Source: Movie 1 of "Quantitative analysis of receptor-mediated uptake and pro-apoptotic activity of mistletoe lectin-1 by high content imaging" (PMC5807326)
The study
The authors add fluorescently labelled mistletoe lectin-1 (ML1), a two-chain ribosome-inactivating plant protein whose B chain binds galactose, to cultured mouse tumour cells, and use automated live confocal imaging to study its binding, uptake, location in the cell and effects on the cells.

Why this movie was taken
It belongs to the live apoptosis assay. CT26 mouse colon carcinoma cells receive 20 µg/mL ML1; a separate movie shows the control. Blue: nuclei (Hoechst 33342). Red: ML1 tagged with Alexa Fluor 647. Green: CellEvent caspase-3/7 reagent, non-fluorescent until active caspases cleave it, after which the dye binds DNA and fluoresces. The grey background looks like a transmitted-light image, but the paper does not describe it. Single panel, 60x, covering 0–72 h. The methods say images were taken every 4 h, but the file seems to hold more distinct frames than that, so the interval is uncertain. No clock or scale bar is visible in the first and last frames.

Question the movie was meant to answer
During continuous exposure to ML1, do the caspase signal and the number of cells change, and if so, when and in which cells?

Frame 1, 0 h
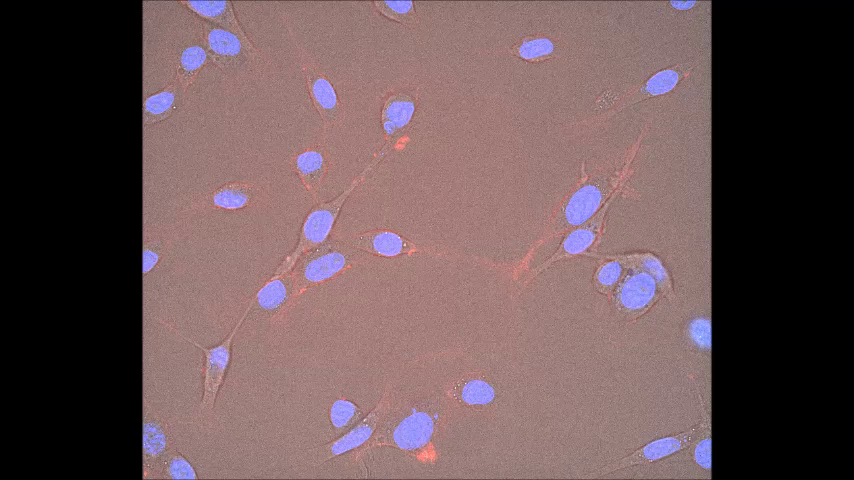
These CT26 colon carcinoma cells are still alive and attached, but ML1 has already bound their surfaces. The lectin's B chain binds galactose-bearing glycoproteins and glycolipids, and the cell's own endocytosis then carries it inward (PMC4835140). From work on this toxin family, some of it travels back through the Golgi to the ER, where the A chain escapes to the cytosol and removes one adenine from the 28S rRNA, stopping protein synthesis (PMC11263228). Ribosome stress and loss of short-lived survival proteins can then activate caspases-3 and -7, which the CellEvent reagent would report in nuclei. The movie asks whether and when this happens, and whether cells are lost.

For now ML1 traces cell margins and long processes, with a few dense patches at cell edges, perhaps membrane ruffles or clustered lectin. It is weak around the nuclei, so most seems to be at the surface, though early uptake can't be excluded. No caspase signal is evident. The cells are sparse and mostly spindle-shaped, with adhesions intact enough to keep them spread, and most of the roughly thirty nuclei are smooth ovals. Two have small buds or satellite bodies, probably micronuclei from faulty divisions, common in tumour lines, rather than apoptotic fragments.

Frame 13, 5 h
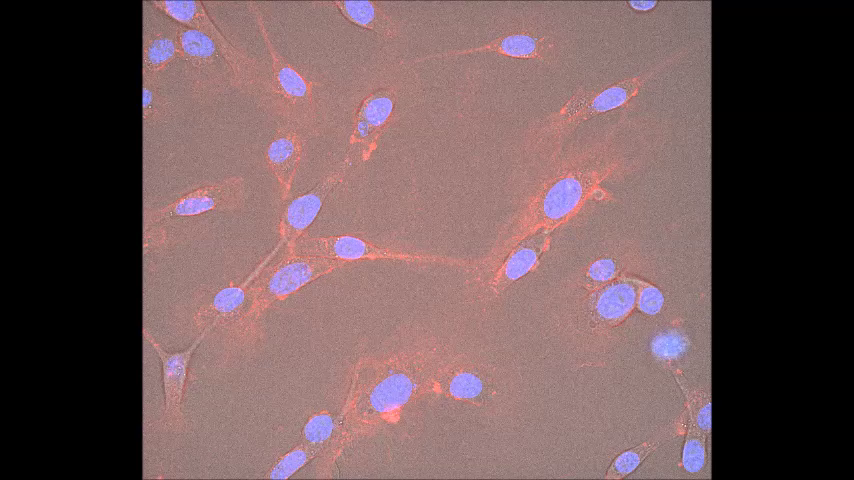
The CT26 cells keep loading ML1 and have probably begun to internalise it, while still behaving like living, motile cells. Over 5 h the lectin signal strengthens progressively. It now shows broad, thin lamellae that were barely visible before, with fine puncta across cell bodies and around several nuclei. That pattern fits endosomes added to surface label, though puncta lying over a nucleus, as in two cells, may be vesicles above or below it. ER delivery and ribosome damage can't be seen here.

The cytoskeleton still works: one cell has extended a long process, and a closely paired cell has moved away from its partner and lost its link to the neighbouring cluster. No clear caspase signal or nuclear condensation appears; one rounded nucleus looks paler, but it is out of focus. Field drift probably explains cells lost at the edges.

The nuclear satellites persist, supporting micronuclei. The dense ML1 patch beside the large nucleus also persists, favouring clustered lectin over short-lived ruffles.

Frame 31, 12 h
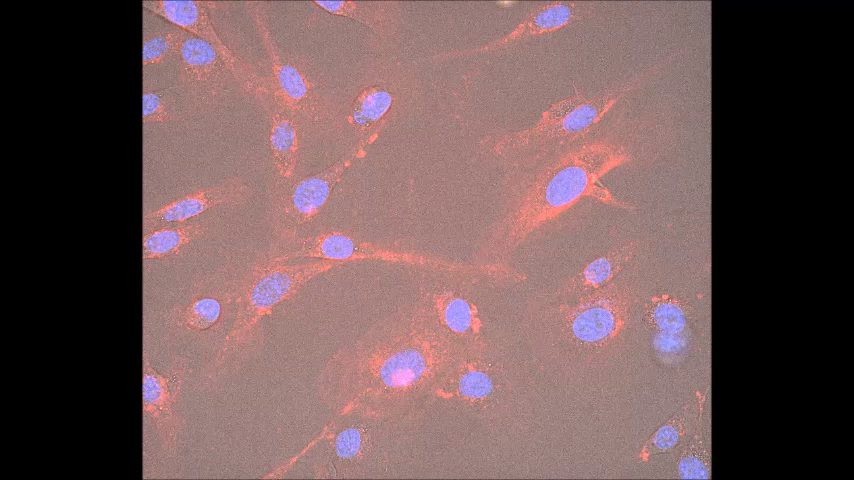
The CT26 cells are taking ML1 in and have begun to slow down, with no sign of caspase-3/7 activity. Nuclei that moved about a quarter to a third of a nuclear length between successive images in the first 9 h move only about a third as far by 12 h, whereas untreated cells in the control keep moving at the early rate. Slower migration is therefore the first population-wide response, plausibly from lectin cross-linking at the surface or early translational stress, neither of which is reported here.

Lectin has built up as puncta and haze around most nuclei, the pattern expected of endosomes and perhaps Golgi. The dense patch at the edge of the large nucleus shifted over it by about 9 h, which could be cross-linked receptors being drawn inward before uptake. Most of the crawling came before the slowdown: by about 9 h one cell had left its large-nucleus partner for the patch-bearing cell, and the trio had loosened.

Several arms withdrew between 5 and 9 h. One cell that lost links on both sides is now compact and rounded, and the cell with nuclear satellites has a tighter outline, with lectin clumps strung along the strand behind it. This may be early toxic stress or ordinary retraction. Others remain broadly spread, and no fragmented nucleus, clear cell loss or mitosis appears.

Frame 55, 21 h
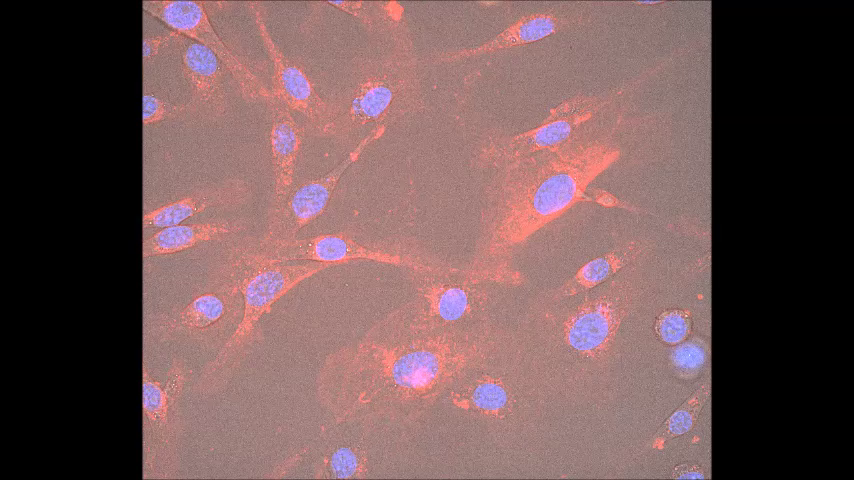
The CT26 cells continue to concentrate ML1 around their nuclei while becoming almost stationary, and at 21 h the population still shows no clear caspase-3/7 activity. Nuclei now shift only about a fifth as far between images as in the first hours, while untreated cells keep moving, so migration fades well before any executioner caspase signal.

One large nucleus has a dense cluster of lectin puncta on one side, suggesting late endosomes or Golgi, though neither is marked. In the broad cell, the patch lying over the nucleus breaks up into puncta, as expected if clustered lectin is being internalised. A clump on the margin of a neighbouring cell has largely gone between about 14 and 16 h, and lectin later overlies its nucleus, so it may have been drawn inward or partly shed.

Shape changes differ from cell to cell. The cell beside the out-of-focus nucleus rounds up with a sharp outline by 19–21 h, probably from weakened adhesion, while another loses most of its long process. Yet a nearby small cell becomes more clearly spindle-shaped, and the compact cell noted at 12 h lengthens again, so its rounding was not a commitment to die. The lectin-beaded strand now looks like its neighbour's process rather than a trail. Nuclei remain intact, with no clear death or mitosis; any ribosome damage has not yet produced visible apoptosis.

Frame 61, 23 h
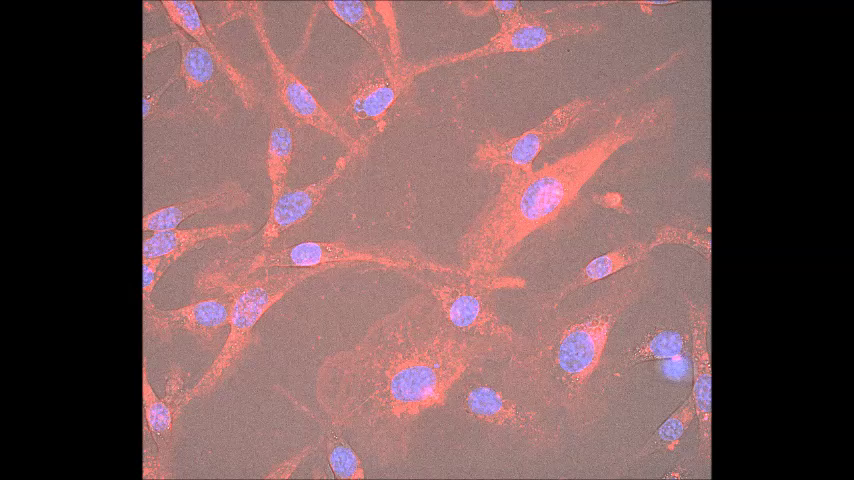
The CT26 cells are alive, more spread and more heavily ML1-labelled than at 21 h, with no clear caspase-3/7 signal and intact nuclei. Almost every cell changes at once: processes lengthen, contacts reform and the lectin-covered area grows by about half. The untreated control also changes abruptly at this same step, so the two images are probably separated by a break or a longer gap, and this should not be read as a sudden recovery within 2 h.

The cell that was round at 21 h has flattened and put out short, lectin-speckled extensions, so its rounding was reversible. Cells newly seen at the edges probably crawled or drifted in; no mitosis is visible.

Lectin is also being redistributed. In the broad cell, the cluster that lay over the nucleus mostly moves off it and gathers beside it, consistent with internalised lectin collecting in a perinuclear compartment. Lectin now overlies the nucleus of the bright, broad cell, probably in vesicles above or below it. In another, lectin surrounds clear, vacuole-like spaces beside the nucleus, perhaps swollen endosomes, although untreated cells also form clear perinuclear vacuoles by about 18 h. The small lectin-rich body tethered to the bright cell is now detached and compact. Lacking a visible nucleus, it is more likely a pinched-off process than a dying cell.

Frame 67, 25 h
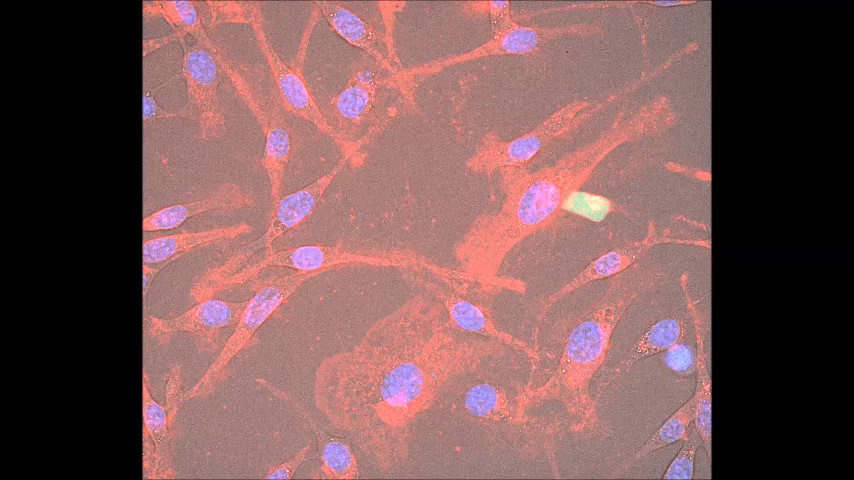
One small body next to the bright, broad cell now gives the first strong signal in the caspase-3/7 channel, though this is not yet clear proof of an apoptotic CT26 cell. It lies where the detached, lectin-rich body was and keeps a short lectin-positive tail, so it is probably the same object, larger and flattened. If so, the simple pinched-off process may be a dying cell or fragment with active caspases. However, the signal fills a straight-edged block with no distinct nucleus, so fluorescent debris or a crystal remains possible. Isolated caspase-positive bodies also appear in the untreated control from about 25 h, so a single one is no evidence of ML1 action.

The attached cells show no comparable signal, and their nuclei stay intact. Several still spread or extend processes. Lectin-rimmed vacuoles now appear in more cells, including the bright one. They could be swollen endosomes or macropinosomes that have taken up lectin, but untreated cells have similar vacuoles, so the toxin need not cause them. The long-standing pale nucleus is now rounder and smoother; condensation is possible, but so is a focus change.

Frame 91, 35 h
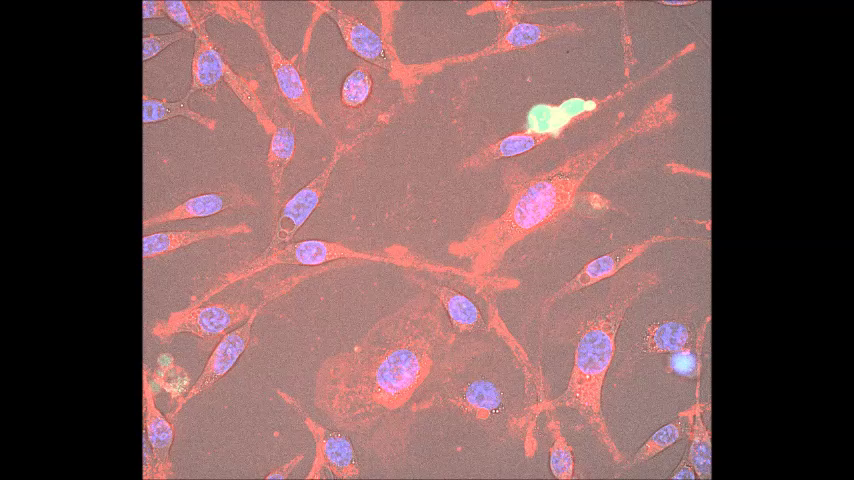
Caspase-3/7 signal is now recurring, in lobed bodies that appear suddenly and break down within hours. The blocky body had faded to a granular, lectin-positive remnant by 28 h, which argues against a crystal and fits a dying body that lost its dye, perhaps through membrane rupture. A blebbed cluster then lights up near the lower-left spindle cell at about 33 h and is vesicular debris by 35 h, when another brightens beside the nucleus of the spindle cell next to the bright, broad cell.

No attached nucleus has vanished from these sites, and no distinct nucleus shows in the bodies. The last one forms exactly where a granular, lectin-rich pad had lain along the spindle cell, so a shed or overlying cell fragment is likely. Untreated cells yield similar isolated bodies over these hours, so this may be background turnover.

The long-standing pale body by the right edge also changes: signal in the caspase channel rises sharply between 25 and 28 h and persists as the body becomes smaller and rounder. It is probably a condensed, loosely attached dead cell, although spill-over from its very bright Hoechst signal isn't excluded.

Lectin labelling has roughly levelled off since 25 h. The micronucleated cell rounds up between 33 and 35 h, another is compact with droplets beside its nucleus, and some vacuoles enlarge. These nuclei stay intact and caspase-negative, and the attached population has not clearly shrunk.

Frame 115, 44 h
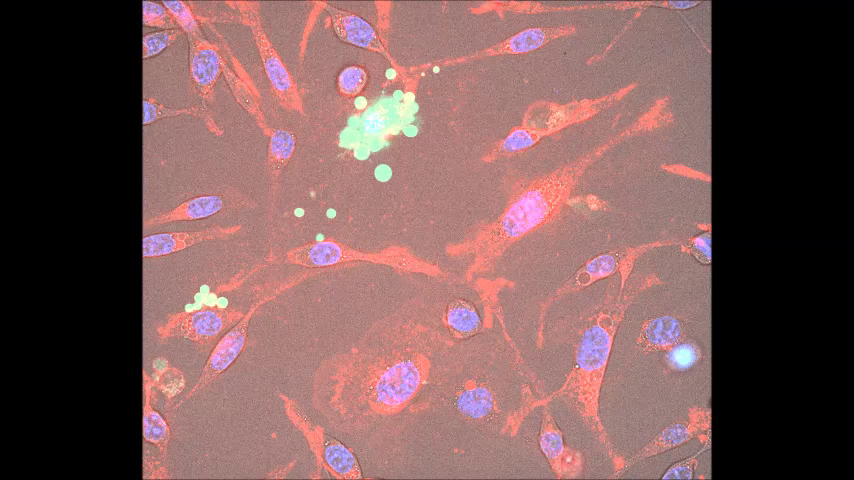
An attached CT26 cell now appears to have died by apoptosis, the first loss of a tracked nucleus with strong caspase-3/7 signal. The vacuolated spindle cell kept its shape to 38 h, then its vacuoles shrank by 39 h and were gone by 42 h, as it shortened and its long process thinned, still caspase-negative. By 44 h its nucleus has disappeared. Small caspase-positive bodies lie at its former site, and a large blebbed mass with a compact, Hoechst-bright core lies along the line of its old process. The mass is probably its detached corpse, though a drifting cell isn't excluded. Final execution therefore took about 2 h or less, after a long delay consistent with accumulated ribosome damage.

The cluster beside the lower-left cell may be scattered apoptotic bodies, since that cell's nucleus is intact. The 35 h lobed body had dimmed to a vesicular ghost by 38 h, so the caspase signal is brief and snapshots undercount deaths. One more cell has rounded up, while the earlier rounded cell remains caspase-negative; rounding alone still doesn't predict imminent death.

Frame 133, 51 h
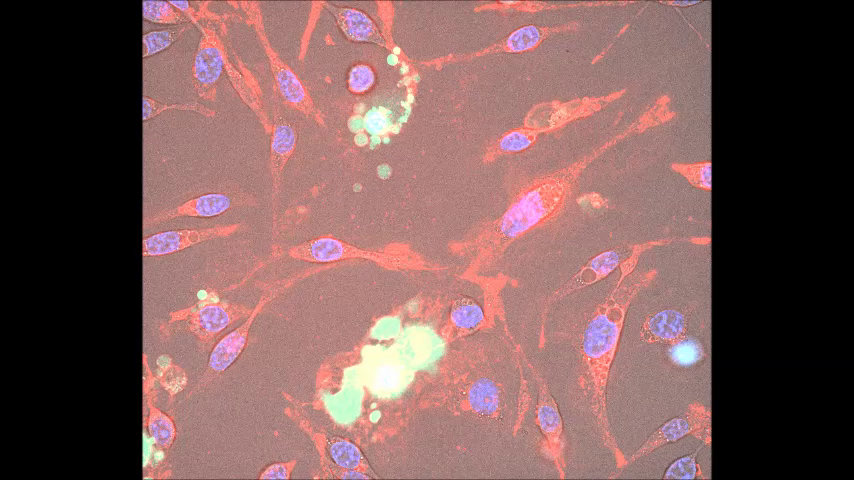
A second attached CT26 cell has been executed, and this one can be followed in place. The broadly spread cell in the lower centre still had a smooth, caspase-negative nucleus at 46 h. By 49 h its nucleus had become a compact, Hoechst-bright core, with intense caspase-3/7 signal spilling into huge lobes. This is clear apoptosis of a tracked cell, in about 3 h or less. Signal beyond the nucleus may reflect out-of-focus glare, or cleaved dye spreading through blebs. The cell never rounded beforehand; it collapsed onto its lectin-coated footprint, probably membrane and adhesion remnants left on the substrate.

The earlier corpse decays: its blebs shrink and dim while the Hoechst-bright core persists, consistent with membrane leakage in secondary necrosis. New caspase-positive bodies at the left edge, from 46 h, lie beside an intact nucleus, so their source is unclear.

Most other nuclei remain intact and negative, including the rounded cell near the corpse. Death is therefore asynchronous, probably reflecting cell-to-cell differences in toxin delivery or survival reserve.

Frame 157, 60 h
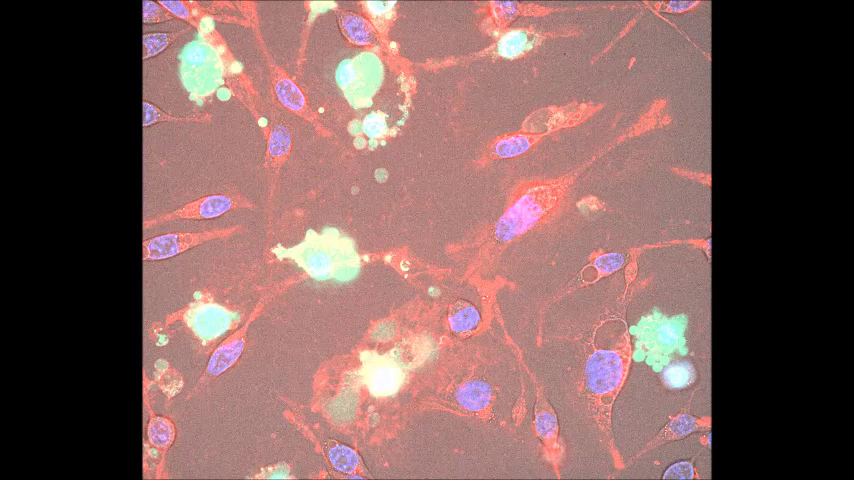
The CT26 population has moved from isolated deaths to a wave of apoptosis. At least seven cells with intact, caspase-negative nuclei at 51 h are now strongly caspase-3/7 positive: the upper-right spindle cell and one at the bottom edge by 55 h, the upper-left and lower-left cells by 58 h, then three more by 60 h, including the rounded cell and the central spindle cell. A further caspase-positive mass enters at the top edge by 53 h, its source partly outside the field. The cells collapse into blebs around a compact core, each within a single step of about 2 h. Delay therefore varies between cells, but execution is fast, as expected once caspase activation becomes self-amplifying. Accumulated ribosome stress is the probable trigger.

The micronucleated cell stayed rounded for about 25 h before it fired. In contrast, the upper-right spindle cell had shortened into a compact body, still caspase-negative, only one image before its caspases switched on, and the central spindle cell died without rounding. On the right, vacuoles enlarge and apparently fuse into one giant compartment, yet that cell's nucleus stays intact and caspase-negative, so vacuolation alone doesn't mean imminent death.

The lower-central corpse loses signal from its lobes but keeps its bright core, probably through membrane leakage. Many neighbours, including the lectin-rich broad cell, still survive.

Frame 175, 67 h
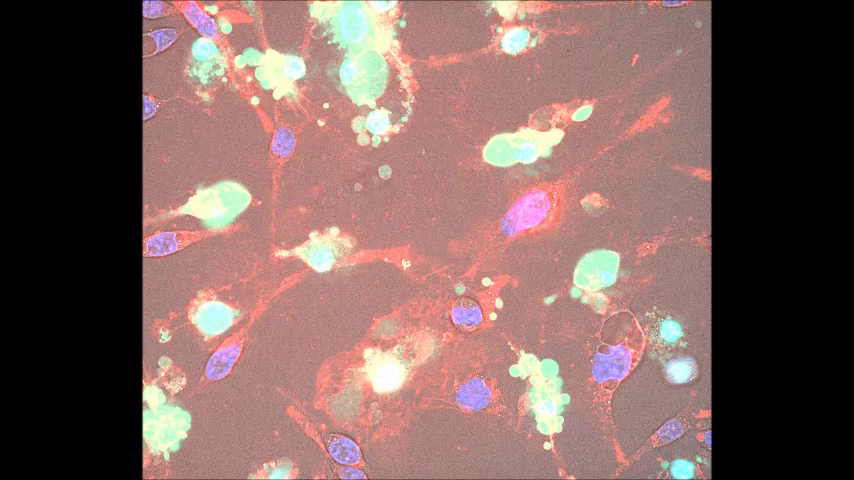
The apoptotic wave is spreading: at least nine more CT26 cells become caspase-3/7 positive. A second upper-left cell, the small vacuolated cell and one in the lower-right corner fire by 62 h, one at the top edge by 65 h, and five more by 67 h. The area with strong caspase signal grows from about 8% to 12% of the field.

Two cells are caught just before full activation. At 65 h the left spindle cell has shrunk and its nucleus is compact, while the upper-right cell's chromatin forms bright patches at the nuclear rim, with little caspase signal. Both light up by 67 h. Shrinkage and chromatin condensation can thus be seen shortly before the reporter saturates, and the remaining switch takes about 2 h or less.

Caspase-positive beads mark the former processes of two dying cells, so processes probably fragment into apoptotic bodies, supporting shed fragments as one source of earlier bodies. The right-hand corpse loses its blebs by 62 h, leaving granular debris and a bright core.

The giant-vacuole cell survives with an indented nucleus; the lectin-rich broad cell survives too, but its long process thins and its body shortens.

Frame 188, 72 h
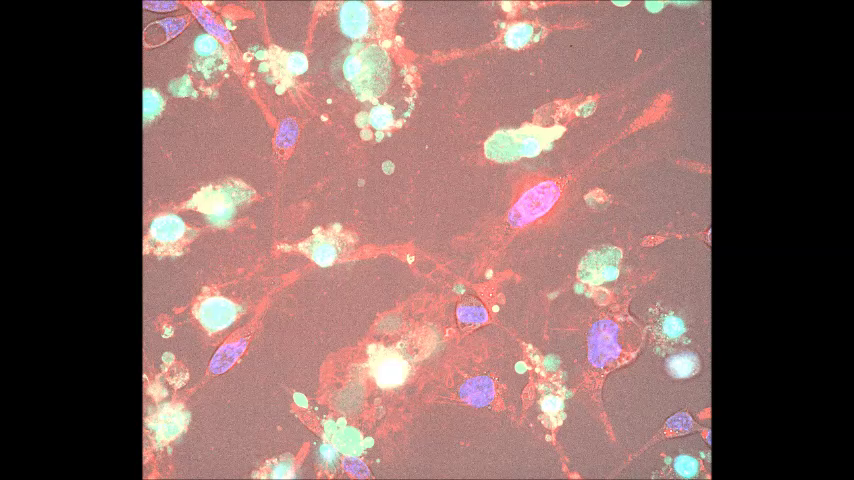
The CT26 population ends with death still spreading but incomplete. Three more attached cells activate caspase-3/7: two at the left by 69 h and the lower spindle cell by 72 h, which collapses into blebs and leaves a caspase-positive bead on its process. Caspase-positive bodies also appear at the top-right edge by 69 h, with their source outside the field. Roughly 20 dead cores now outnumber about a dozen intact, negative nuclei, some cut off at the edges. Because corpses stay attached, counting Hoechst objects alone would understate the loss.

Older corpses lose lobe signal and turn granular while their cores stay bright, as expected if membranes leak in secondary necrosis. The total caspase-bright area therefore stops growing although cells keep dying.

The giant vacuole shrinks by 69 h and again by 72 h, and its cell's nucleus shifts, still negative. It may have expelled fluid or ruptured; the first tracked cell to die also lost its vacuoles beforehand, but this one's fate is open. The lectin-rich cell narrows further without firing, so heavy ML1 labelling doesn't predict early death. Survivors may have less ribosome damage or more survival reserve. The untreated control shows no such wave: its caspase-positive bodies stay few and small to the end, so the mass death can be attributed to the ML1 treatment, though not to a particular step in its action.

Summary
ML1's B chain binds galactose-bearing surface molecules and endocytosis carries the lectin inward (PMC4835140). From other work, the A chain then reaches the cytosol and damages 28S rRNA (PMC11263228), though this movie cannot show that step. At 0 h the CT26 cells carry ML1 along their margins and processes. By 12–21 h lectin has built up around most nuclei, consistent with endosomes and perhaps Golgi, and the cells' migration has dropped to about a third or less of its early rate, while cells still spread and sometimes reverse their rounding. Isolated caspase-3/7-positive bodies appear from 25 h, and vacuoles grow in several cells, but both also occur in the untreated control. The first tracked cell appears to die by 44 h; a second is clearly executed in place by 49 h. At least seven more follow by 60 h, nine by 67 h and three by 72 h. Cells wait for very different times, one of them rounded for about 25 h, but collapse into blebs around a compact nucleus within about 2–3 h. Old corpses then turn granular and lose lobe signal, probably through secondary necrosis. About a dozen cells still have intact, negative nuclei at the end.

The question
Yes. Caspase-3/7 signal clearly rises: none is evident at 0 and 21 h, isolated bodies cover under 1% of the field to 42 h, the first tracked cells die between 42 and 49 h (about 4%), and a wave runs from 53 h to a plateau near 12% from 67 h. Spindle, spread and rounded cells all fire. Intact, caspase-negative nuclei fall from about 27 at 35 h to about a dozen at 72 h, beside roughly 20 dead cores. Total Hoechst-stained objects do not fall because corpses stay attached, and drift and migration make counts approximate. In the untreated control, caspase signal never exceeds 0.8% of the field and shows no wave; nuclei rise from 25 to about 40 by 30–37 h, and dividing cells appear. The mass death is therefore tied to ML1 rather than to dye or imaging stress. The movie holds only 32 distinct images, about 2.3 h apart if evenly spaced, and both movies show a discontinuity between 21 and 23 h, so exact times are uncertain.

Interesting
First, the most heavily ML1-labelled cell outlives many dimmer ones. Delivery to the cytosol or survival reserve may matter more than total uptake, although surface lectin and cell size confuse the comparison. Confidence is moderate, from one cell. Tracking ML1 per cell against time to caspase activation, with a translation reporter, would test it.

Second, large vacuoles form beside nuclei; they vanished before the first tracked death, and a giant one shrank late in a surviving cell. Untreated CT26 cells form similar vacuoles by 18 h, so formation is not a toxin effect in itself; only their late enlargement or loss might be. They could be swollen endosomes, macropinosomes or dilated ER. Measuring vacuole size over time in both conditions, with Rab5, LAMP1 and ER markers, would help.

Third, the cells nearly stop migrating by 9–12 h, some 30 h before the first tracked death, and no clear mitosis was seen in 72 h, whereas control cells keep moving and show mitotic figures at 25, 30, 37 and 51 h. Blocked protein synthesis or lectin cross-linking at the surface could do this. Confidence is moderate, because brief mitoses could fall between images and each condition is one field. A translation reporter, FUCCI or EdU, and a binding-only B chain would separate the causes.

